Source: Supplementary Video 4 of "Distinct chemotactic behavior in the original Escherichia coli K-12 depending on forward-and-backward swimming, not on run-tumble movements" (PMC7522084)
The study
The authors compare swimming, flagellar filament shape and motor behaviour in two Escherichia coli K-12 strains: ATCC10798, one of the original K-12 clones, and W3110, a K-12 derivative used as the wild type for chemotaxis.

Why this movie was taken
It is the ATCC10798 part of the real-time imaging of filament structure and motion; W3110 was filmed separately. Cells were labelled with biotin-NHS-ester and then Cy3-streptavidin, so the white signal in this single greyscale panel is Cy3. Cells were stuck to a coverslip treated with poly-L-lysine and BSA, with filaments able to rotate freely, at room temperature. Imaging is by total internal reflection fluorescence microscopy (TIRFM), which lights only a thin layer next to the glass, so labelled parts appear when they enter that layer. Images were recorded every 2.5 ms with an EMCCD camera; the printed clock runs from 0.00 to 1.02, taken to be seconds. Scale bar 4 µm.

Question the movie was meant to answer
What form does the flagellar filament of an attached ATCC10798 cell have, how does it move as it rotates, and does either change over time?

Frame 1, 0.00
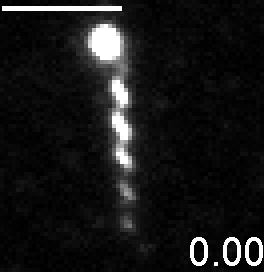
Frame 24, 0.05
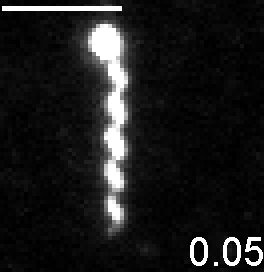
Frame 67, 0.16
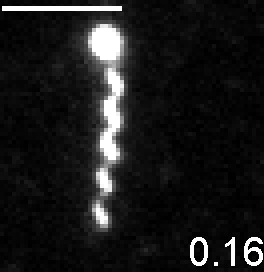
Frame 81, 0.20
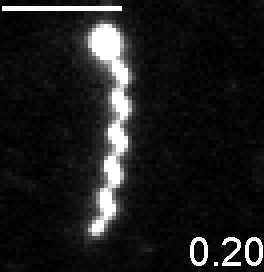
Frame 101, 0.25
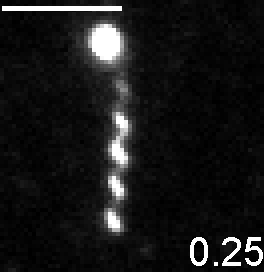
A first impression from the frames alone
A curly-like filament keeps its form when the motor reverses, predicting back-and-forth swimming without a polymorphic tumble. Frames: the near-glass turns stay about 1.1 µm apart and keep the same angle to the filament axis at opposite leans (frames 176 and 411), under both rotation senses, and through stops and restarts. No front of a longer-pitch form leaves the base. Established: in ordinary E. coli, reversal can repack normal filaments into right-handed forms, which helps the cell tumble. Inference: a filament with only one available form would simply invert its thrust on switching. Free ATCC10798 cells should then go forward and backward, and the pushing sense should be opposite to that of a normal left-handed filament. A brief repacking at frames 141-168, when the filament is hidden, is not excluded, and this is one filament.

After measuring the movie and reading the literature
Curly flagellum keeps shape when its motor reverses
In one filmed E. coli cell the corkscrew filament kept the same short-pitch, right-handed shape through three visible reversals of its rotation (a fourth was hidden), and the source paper already reports this and the back-and-forth swimming that follows from it.

What is not tested comes first. This is one filament on a stuck cell; it cannot show swimming, and no movie I opened shows a free ATCC10798 cell reversing.

Ordinary E. coli run with left-handed normal filaments. When a motor reverses, its filament is twisted into a right-handed form, which helps the cell tumble. The first reader saw that this filament does not change, and predicted that free cells should go back and forth.

The observation holds for what can be seen. There are four sustained changes of rotation sense. Three are in view, and the form is unchanged in three of three; the fourth falls in the dark interval around frames 138-170 and is undecided. Spacing of the turns is 1.12 um with waves to the tip and 1.11 um with waves to the body or at rest, and the slant keeps one sign in 98-99% of segments. To look for a longer form spreading from the base I fitted the two halves separately: the near half stays at 1.09-1.18 um, including just after the first reversal. Against this, the far half gave long readings in 13 of 14 frames at 171-184; it is dark then, so its shape is simply unknown until 185. At 400 frames/s, rates of 69-87 Hz are not aliased.

The absence means something, because the same kind of fit finds change elsewhere: W3110 in Video 7 reads long in 0 of 68 frames before and 64 of 64 after its transition, and Video 6 goes from 2.26 to 1.20 um. A free ATCC10798 cell in Video 3 keeps 1.09 um turns and moves filament-first at about 6 um/s. About a fifth of the spectral fits there ran long, but peak spacing in those frames is 1.07 um. Filaments with the same flagellin in Video 11 match (1.07-1.12 um) only if its captioned 2 um bar is really 5 um.

The explanation is the paper's own. Its abstract states right-handed filaments regardless of switching; its TIRFM section cites this movie and assigns forward swimming to CW and backward to CCW; its discussion cites it again. Supplementary Fig. 2a shows equal form in both senses over many filaments. Figs 1, 2 and 4 give the 151-degree turns, labelled free cells moving both ways, and the fliC swaps. Motor speed is alike in the two strains. The molecular cause is inferred, by them and by me.

One refinement, also theirs: turning angles peak at 70 degrees too, and many-flagellum cells wobble. The finding is real, supported and already published.

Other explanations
1. Brief repacking in the hidden frames 138-170, then recovery: 0.03. For: filament out of the lit layer, and the distal half unmeasured until 185. Against: proximal turns about 1.1 um before and after; 3 of 3 visible changes show none.

2. Kymograph reversal from aliasing, drift or lean: 0.01. Against: 69-87 Hz at 400 frames/s; axis refitted per frame; slow-downs and stops precede the changes.

3. Motor too weak, rather than filament locked: 0.03 as main cause. For: the paper raises it. Against: tethered rotation 7.3 +/- 1.4 vs 7.0 +/- 1.3 Hz, P = 0.19, and the fliC swap is enough. Limit: that is high load and low speed only.

4. Contact with the glass holds the form: 0.01. Against: short turns in a free cell and in electron micrographs; W3110 filaments near glass do transform.

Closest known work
PMC7522084 (opened; the source): same movie, same conclusion, and the swimming prediction tested. What is left as new: nothing but frame-level numbers.

Nearest other paper opened, PMC7326100 (passages): E. coli delta-cheY swarm cells reverse with filaments staying normal and no motor switching. Same: reversal without polymorphism. Differs: no motor reversal, left-handed form, bundle rolls round the body.

PMC11853445 (passages): review; normal to right-handed change at tumbles. Passages shown do not mention ATCC10798.

The source cites a curly Salmonella mutant that reverses (its ref. 24) and point mutants lacking polymorphism (refs 35, 37); these were not opened.

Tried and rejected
- Long fits on frames 144-183: filament only partly lit; peak spacing of lit turns about 1.1 um.
- First Video 6 fit after the switch gave 2.6 um because it mixed two filaments and dark rows; a region drawn on one filament gave 1.20 um.
- First Video 7 fit was unstable (isolated readings of 2.3-3.4 um before the change); a taller region gave 0 of 68 above 1.5 um.
- Video 3: 56 of 300 fits exceed 1.5 um. Peak spacing in those frames is 1.07 um (54 usable); overall 1.09 um, with 10 of 295 above 1.5 um. Turns blur near frames 112-148 and stay straight in outline.
- Video 11 first region missed the filament; redone.
- Direction of rotation in the hidden gap: correlation peaks at zero lag, uninformative.

